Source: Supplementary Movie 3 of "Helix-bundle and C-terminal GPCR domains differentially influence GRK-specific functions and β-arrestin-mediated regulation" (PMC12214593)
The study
The authors swap the C-terminal tails of two G protein-coupled receptors, the β2 adrenergic receptor (b2AR) and the vasopressin V2 receptor (V2R), and test how the transmembrane helix-bundle and the tail each affect phosphorylation by GRKs, β-arrestin binding, signalling and trafficking.

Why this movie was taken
It is one of four movies, one per receptor variant, following live cells during stimulation. Here HEK293 Control cells (normal GRK levels) were transfected with the chimera b2V2 (b2AR helix-bundle, V2R tail) tagged with CFP (blue), β-arrestin2-YFP (green) and the early endosome marker Rab5-mCherry (red). Overlapping colours mix in the merged image. The agonist isoprenaline (1 µM) is added at 0 s. Single-panel confocal view, one image every 30 s; the printed clock runs from -90 s to 810 s. Scale bar 10 µm.

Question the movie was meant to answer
Does the distribution of the receptor, β-arrestin2 or Rab5 in the cell change after agonist is added, and if so when and where?

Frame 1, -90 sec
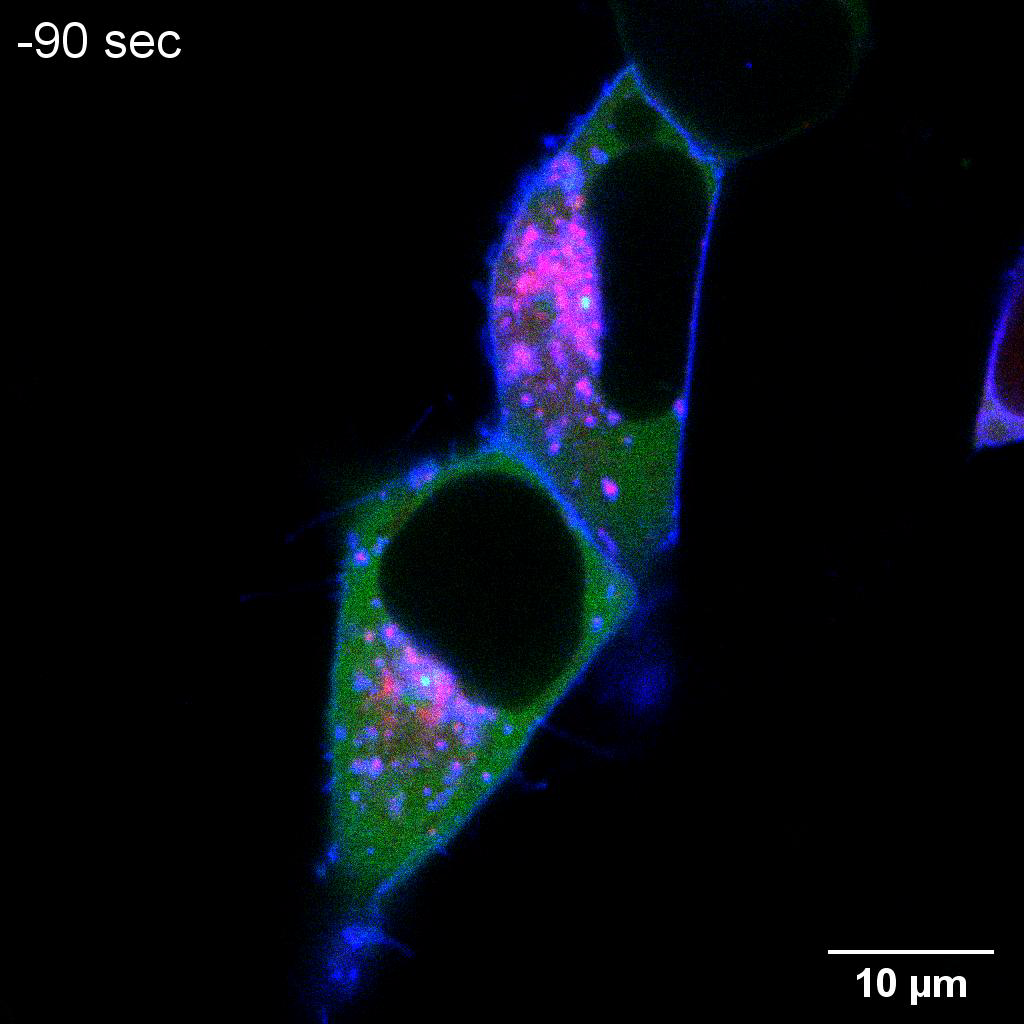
These HEK293 cells carry a GPCR shut-off and internalisation pathway, filmed here 90 s before stimulation. In related receptors, agonist opens the helix-bundle, GRKs phosphorylate the C-terminal tail, and β-arrestin2 binds the phosphates and the activated core, blocking G protein coupling and linking the receptor to clathrin-coated pits. Vesicles then fuse with Rab5 early endosomes. The native β2AR tail usually holds arrestin briefly, whereas the V2R tail, with its phosphorylation clusters, holds it long enough to reach endosomes. The chimera b2V2 joins the isoprenaline-responsive β2AR bundle to that tail, so the experiment asks whether arrestin is recruited and stays with the receptor.

At rest, the receptor outlines the plasma membrane, its fine protrusions and the contact between the two cells, but also fills many vesicles. Many of these carry Rab5, especially beside the nucleus, so an internal endosomal pool exists before agonist; basal endocytosis probably supplies it, perhaps increased by overexpression. β-arrestin2 is spread through the cytosol and excluded from nuclei, consistent with its known nuclear export, with no clear enrichment at the membrane or on most receptor vesicles. Each cell has one bright juxtanuclear arrestin spot, possibly the centrosome. In the lower cell a faint arrestin haze lies beside it, inside the receptor pool, so slight basal engagement cannot be excluded. Most arrestin is nevertheless unengaged and available for recruitment.

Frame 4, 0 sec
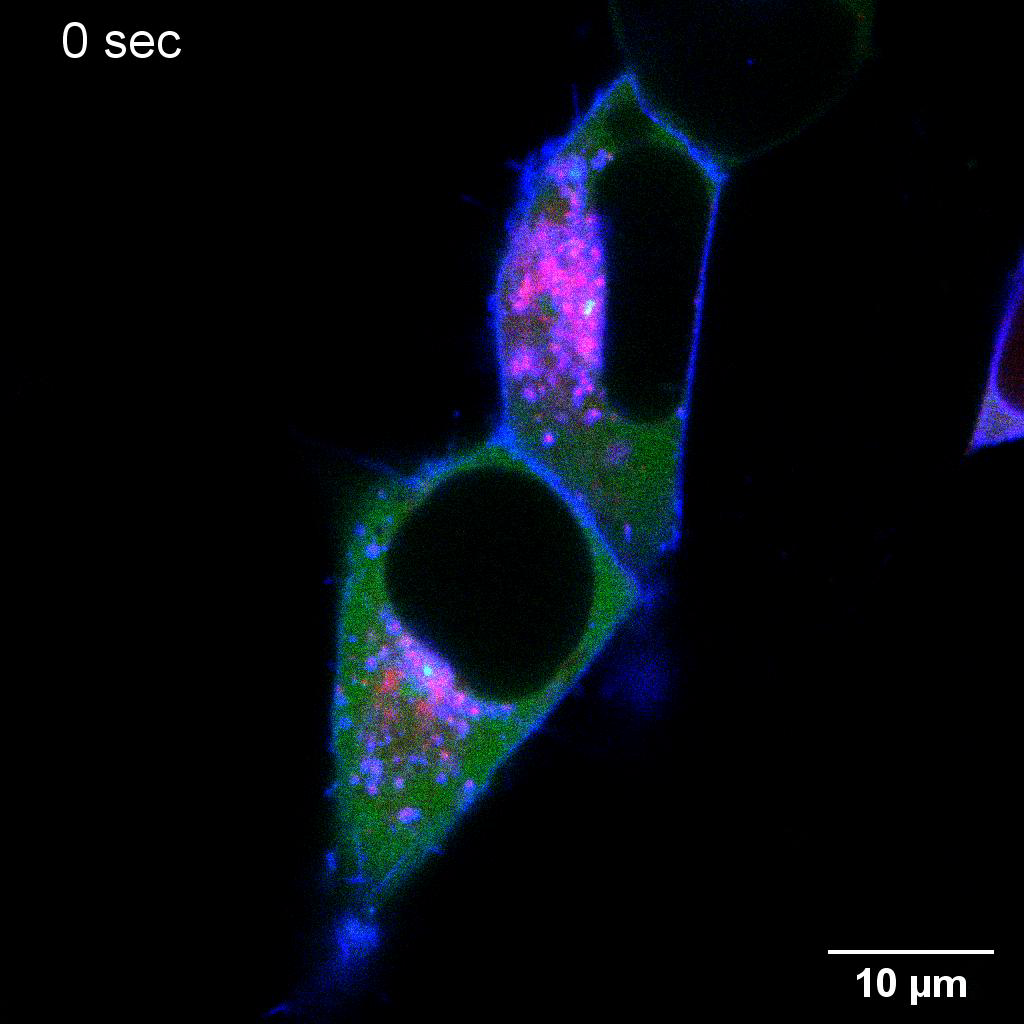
The pathway stays at rest up to the moment isoprenaline is added, so this interval sets the baseline. β-arrestin2 remains diffuse in the cytosol and out of the nuclei, with no lasting enrichment at the receptor-rich plasma membrane or on most Rab5 endosomes. Apart from the faint haze in the lower cell's pool, the V2R tail without an agonist-activated bundle does not visibly gather arrestin here, presumably because few tails are phosphorylated. The 0 s image comes too early to show a response.

The endosomes are not static: scattered receptor- and Rab5-positive vesicles in the outer cytoplasm change place from image to image, while the dense pool beside each nucleus persists. Such movement probably reflects microtubule transport, plus vesicles drifting through the optical section; 30 s sampling cannot follow individuals. The juxtanuclear arrestin spot also persists in both cells, and in the upper cell it now looks elongated, perhaps paired, which favours a centrosome: in other cells β-arrestin2-GFP forms one or two bright spots near the nucleus that carry pericentrin (PMC2579577). Because it precedes agonist, it should not be counted as recruitment later.

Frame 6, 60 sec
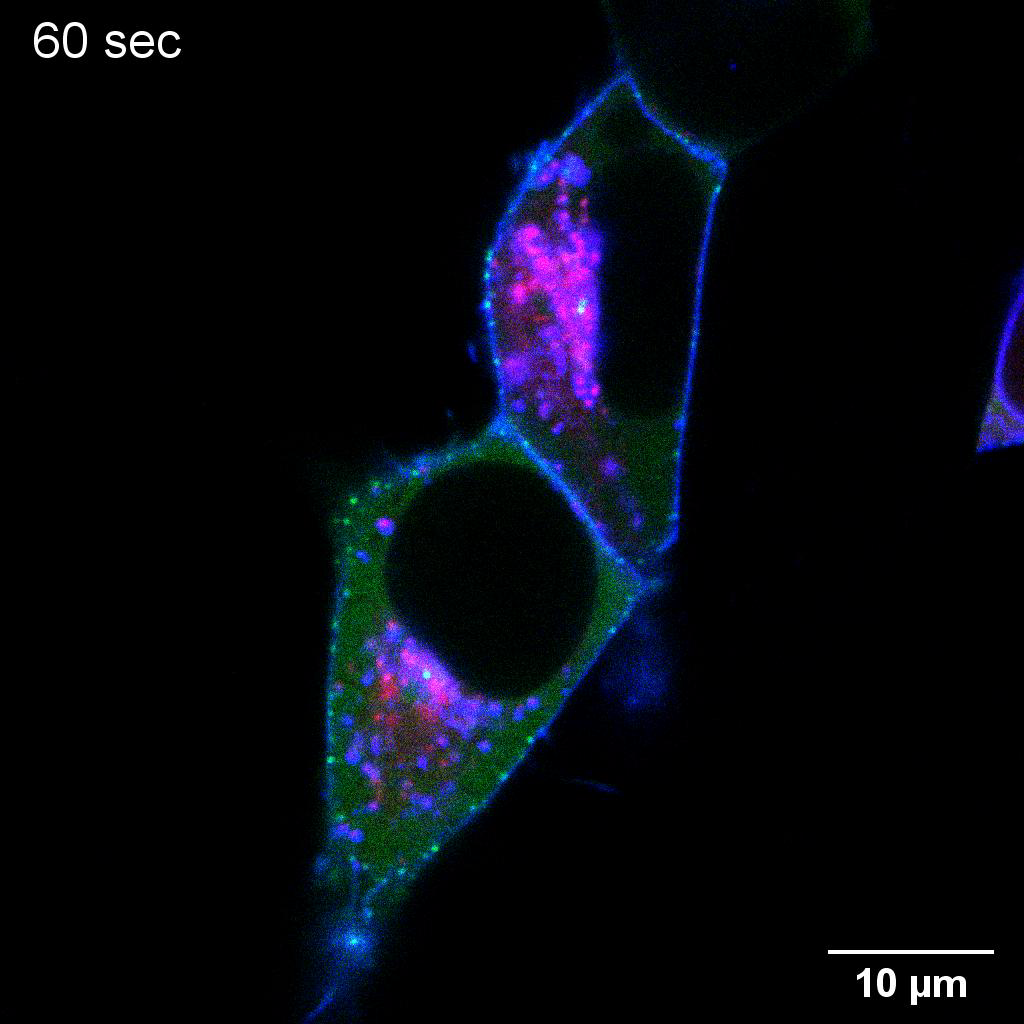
Isoprenaline has started the shut-off step: β-arrestin2 leaves the cytosol for activated b2V2 at the plasma membrane. Faint puncta appear by 30 s, and by 60 s both cells have bright arrestin spots strung along the receptor-lined edge, while the cytosolic arrestin dims, most clearly in the upper cell. Bleaching or a focus shift could add to the dimming, but would not create new puncta.

Agonist-bound bundles have probably let GRKs phosphorylate the V2R tails, creating arrestin docking sites. The arrestin gathers in spots although the receptor still forms a nearly continuous outline, which suggests capture in clathrin-coated pits, where arrestin binds clathrin and AP2; no clathrin marker confirms this.

The spots lack obvious Rab5, so arrestin has not visibly reached early endosomes. The pre-existing receptor endosomes also remain largely arrestin-free, perhaps because agonist or GRKs have not reached those receptors. The juxtanuclear arrestin spots persist unchanged.

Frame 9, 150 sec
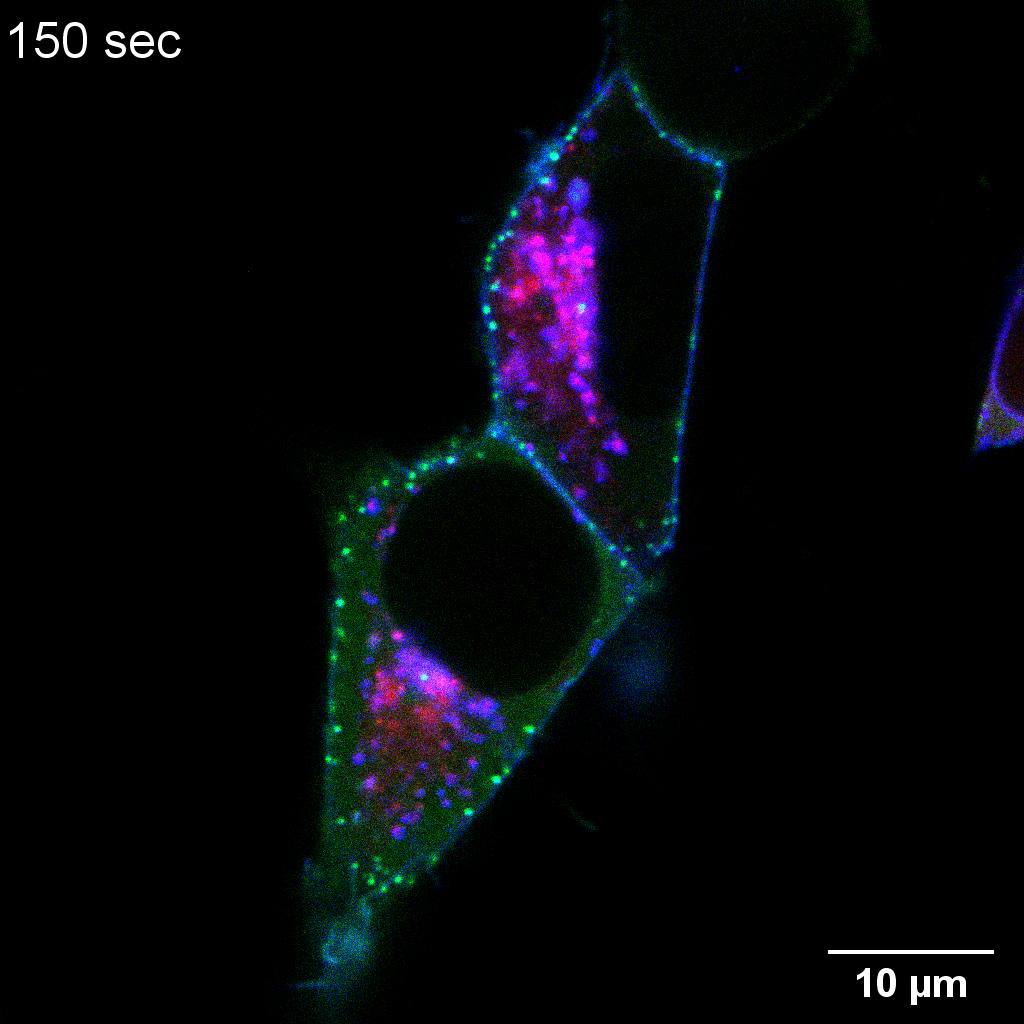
Activated b2V2 keeps drawing β-arrestin2 out of the cytosol and packing it into clusters at the cell surface. Between 60 and 150 s the arrestin puncta become brighter and more distinct along the edges of both cells; the upper cell's puncta are still strengthening at 150 s, while the lower cell's level off from about 120 s. The diffuse pool drops further: by 150 s about a quarter of the 0 s cytosolic signal remains in the upper cell and about half in the lower, so supply may soon limit recruitment in the upper cell.

The receptor outline stays continuous through 120 s. Its dimmer look at 150 s is not receptor leaving the membrane, because receptor signal falls together by about a third everywhere in the field, including vesicles and a neighbouring cell. Some arrestin puncta now lie just inside the outline, notably at the lower cell's tapered end; they may be newly pinched-off vesicles, or pits on sloping membrane.

Delivery to early endosomes is not yet evident: most puncta lack clear Rab5, and the juxtanuclear endosomes remain largely arrestin-free. Arrestin's persistence at the surface fits stable binding to the V2R tail, but bulk puncta cannot distinguish this from rapid exchange.

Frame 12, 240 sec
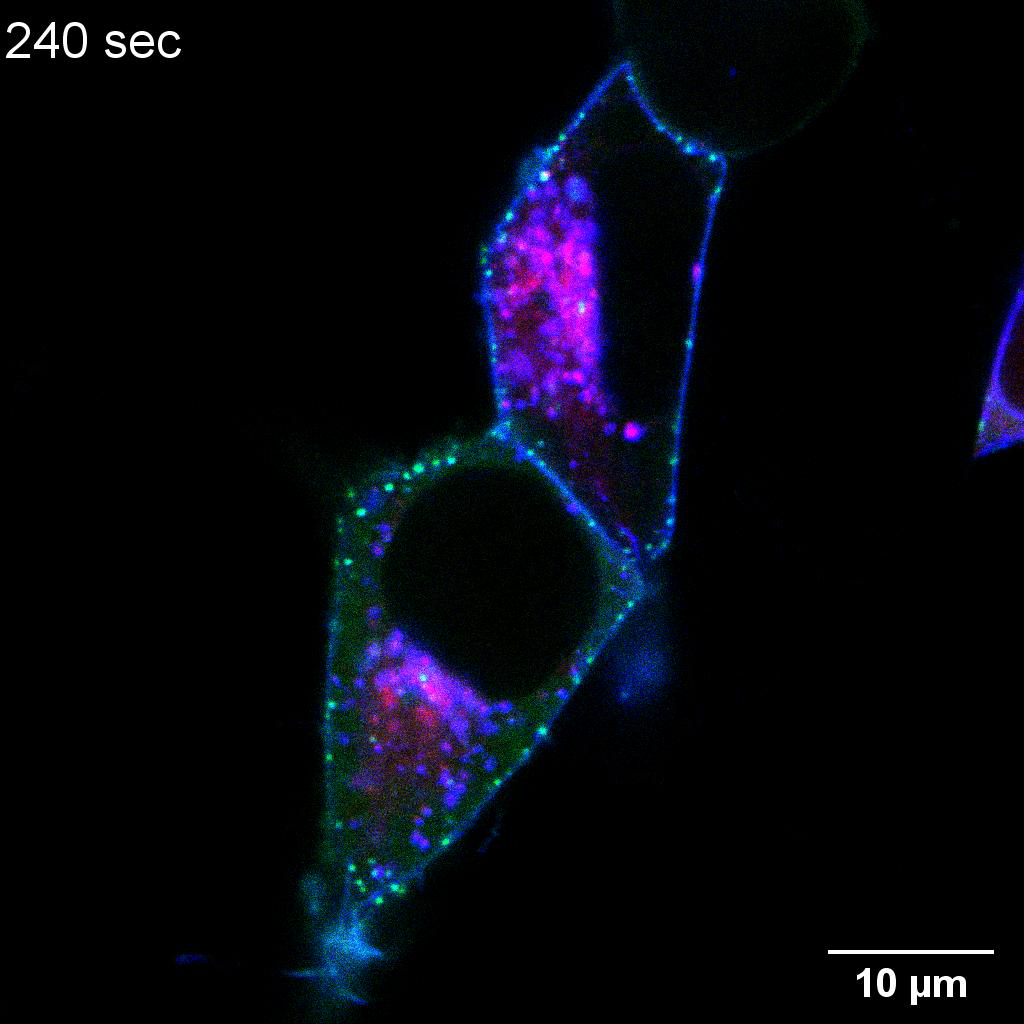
Recruitment has moved from a rapid build-up to a sustained phase, and the first signs of inward transfer appear. β-arrestin2 stays clustered with b2V2 at the cell surface, but the upper cell's surface puncta peak around 180 s and have lost about a fifth of their summed signal by 240 s, while the lower cell's hold steady and its diffuse arrestin falls slightly further. The receptor share of the puncta is the same as at 120 s, so receptors are not visibly concentrating further in, or leaving, the arrestin-rich sites.

In the lower cell's tapered end, several arrestin puncta sit inside the outline and lack clear Rab5, so they may be carriers or pits on sloping membrane. Deeper in both cells, a few small arrestin spots now lie on receptor vesicles away from the surface, and most of these also overlap Rab5. There are roughly ten per cell at 240 s against two to four at 150 s, which is consistent with the first arrestin-bearing receptors reaching early endosomes, although crowding in one plane allows chance overlap. Most of the juxtanuclear pool remains arrestin-free, and Rab5- and receptor-positive vesicles keep moving, one reaching the nuclear margin in the upper cell without arrestin.

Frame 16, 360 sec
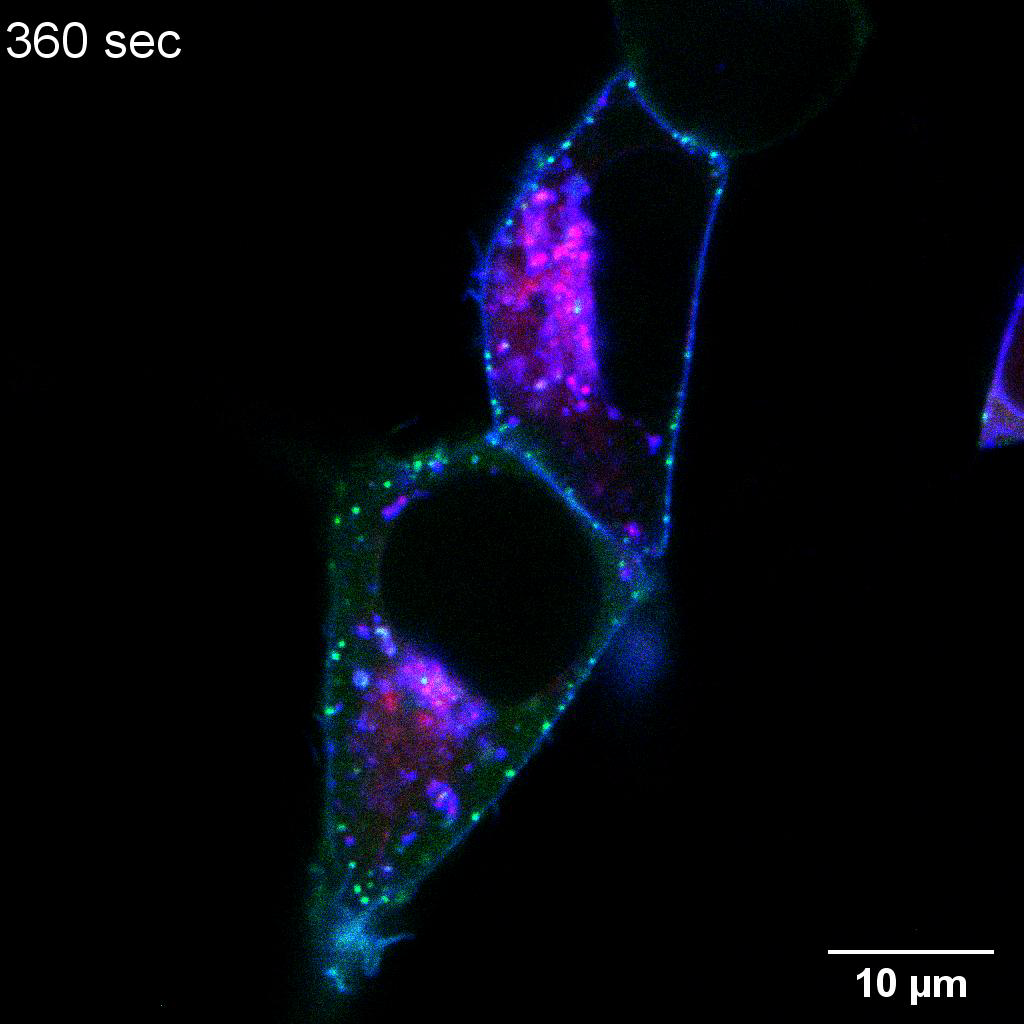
The pathway is carrying more β-arrestin2 inward: receptor-bearing endosomes in the lower cell now acquire it visibly, beyond the few small spots seen at 240 s. By 300 s a vesicle at the pool's nuclear corner carries arrestin with receptor, and by 330 to 360 s several larger vesicles at the edge of the juxtanuclear pool carry both proteins. Some also contain Rab5, while others, such as a large one on the outer flank, show little, so early endosome identity is only partly supported. The upper cell's pool also holds several small arrestin spots, most of them on Rab5-positive vesicles.

Incoming vesicles probably deliver receptor–arrestin complexes by fusing with existing endosomes, as expected if the phosphorylated V2R tail holds arrestin through internalisation. Direct recruitment of cytosolic arrestin to receptors already there is also possible. Deeper in the lower cell, receptor vesicles form a larger, ring-like or clustered structure with Rab5 and arrestin patches, consistent with fusion or tethering.

Surface arrestin puncta and the receptor outline persist, so recruitment at the membrane continues alongside this incomplete transfer. In the upper cell, the surface arrestin is about a third below its 180 s peak.

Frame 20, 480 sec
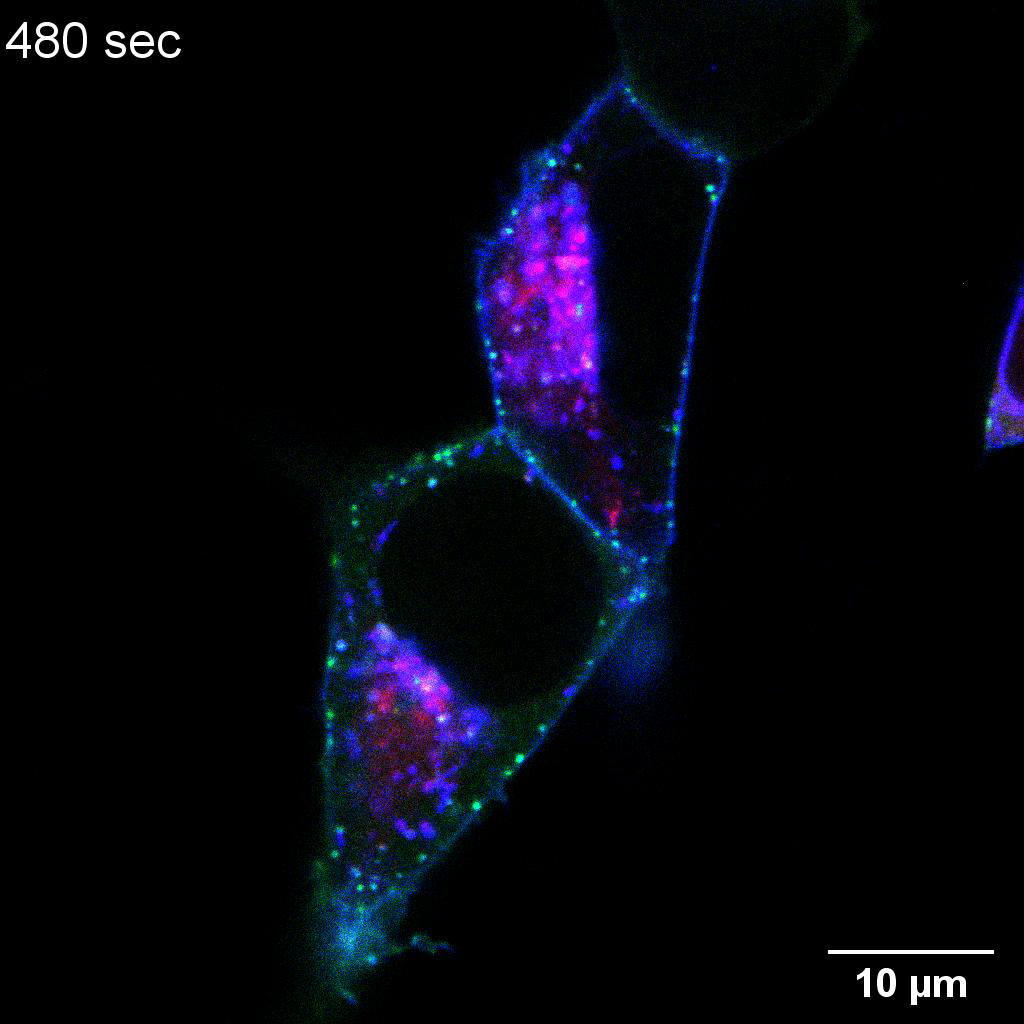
Both cells are slowly loading more β-arrestin2 onto internal receptor vesicles, and most of these now also carry Rab5. In the lower cell, the pool's corner against the nucleus brightens in all three markers at 390 s and stays, although it is less compact by 480 s. Other pool vesicles also appear to combine all three markers, which strengthens the case for early endosomes, although crowding can overlay separate vesicles and one spot may be the arrestin focus present before agonist. The upper cell, despite its nearly exhausted cytosolic arrestin, holds about as many deep arrestin spots as the lower cell, including one at the nuclear side of its pool, so arrestin is probably arriving with internalised receptor rather than from the cytosol.

Transfer remains selective: many receptor vesicles in the lower cell's outer cytoplasm still lack arrestin. They may hold receptors internalised before stimulation and never phosphorylated. The ring-like cluster noted at 360 s separates into smaller, shifting vesicles, so it was probably transient tethering rather than completed fusion.

Surface arrestin puncta persist, and the receptor still outlines both cells, with a first thinning along the lower cell's edge beside the nucleus, so b2V2 is far from fully internalised after eight minutes.

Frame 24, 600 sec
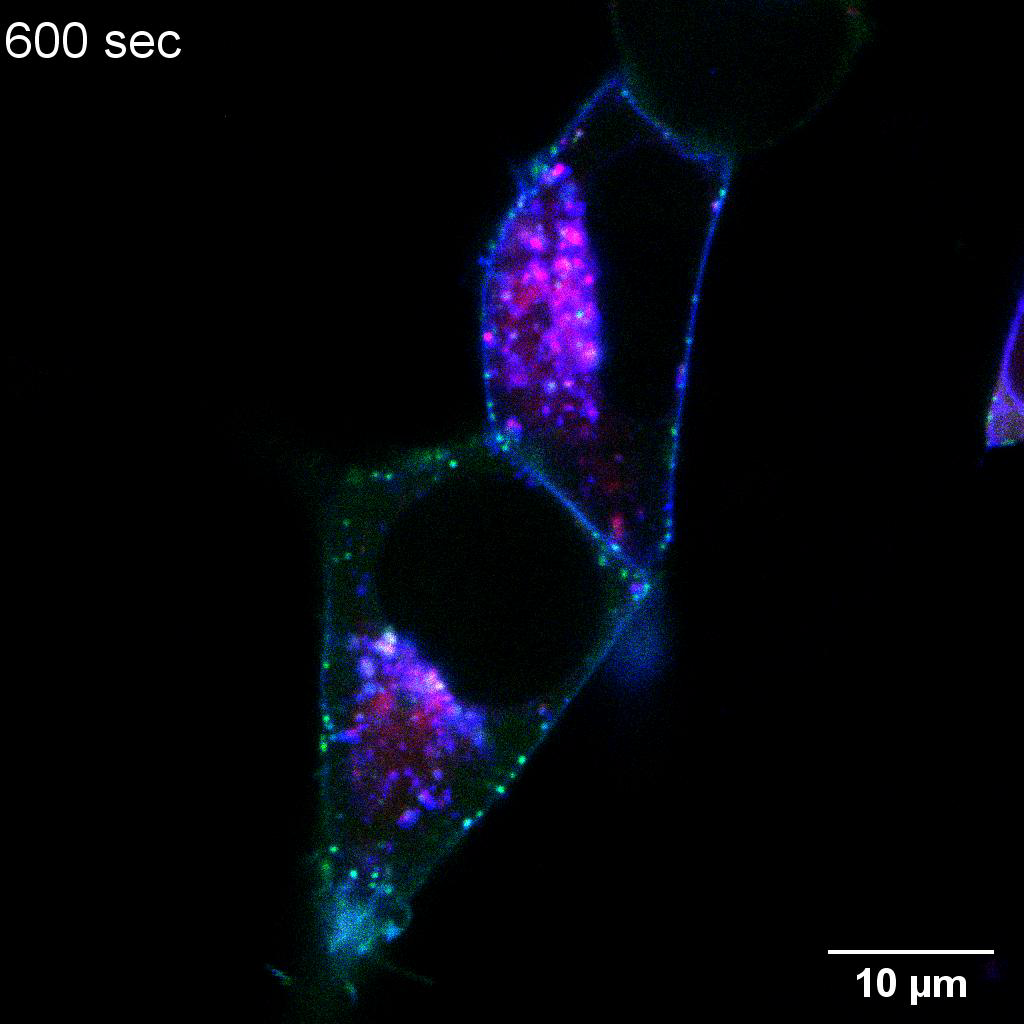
B2V2 now thins at the lower cell's surface while β-arrestin2 keeps accumulating on its juxtanuclear endosomes. Relative to a neighbouring cell, the receptor outline beside the nucleus is down to roughly half its resting brightness by 600 s and the opposite free edge has started to fade, while the juxtanuclear receptor pool becomes denser. This fits net internalisation, although membrane tilting out of the optical section could contribute, since arrestin puncta beside the nucleus also blur.

The corner patch against the nucleus, which had loosened after 480 s, tightens by 600 s into a compact spot strong in all three markers. Several vesicles along the pool's outer flank also pick up arrestin, so the arrestin-free population is shrinking somewhat. Endosomes may be fusing or clustering, although crowding still allows separate vesicles to overlap.

In the upper cell, arrestin gathers on vesicles along the nuclear side of the pool, brightest near 540 s, and on more scattered ones by 600 s, so loading is not confined to the lower cell. An elongated Rab5-rich, receptor-poor structure beside the cell contact, present since about 450 s, recurs through 600 s. It looks like a tubular or clustered early endosome, but carries little arrestin and is not evidence of delivery.

Surface puncta remain in both cells, so internalisation is still partial.

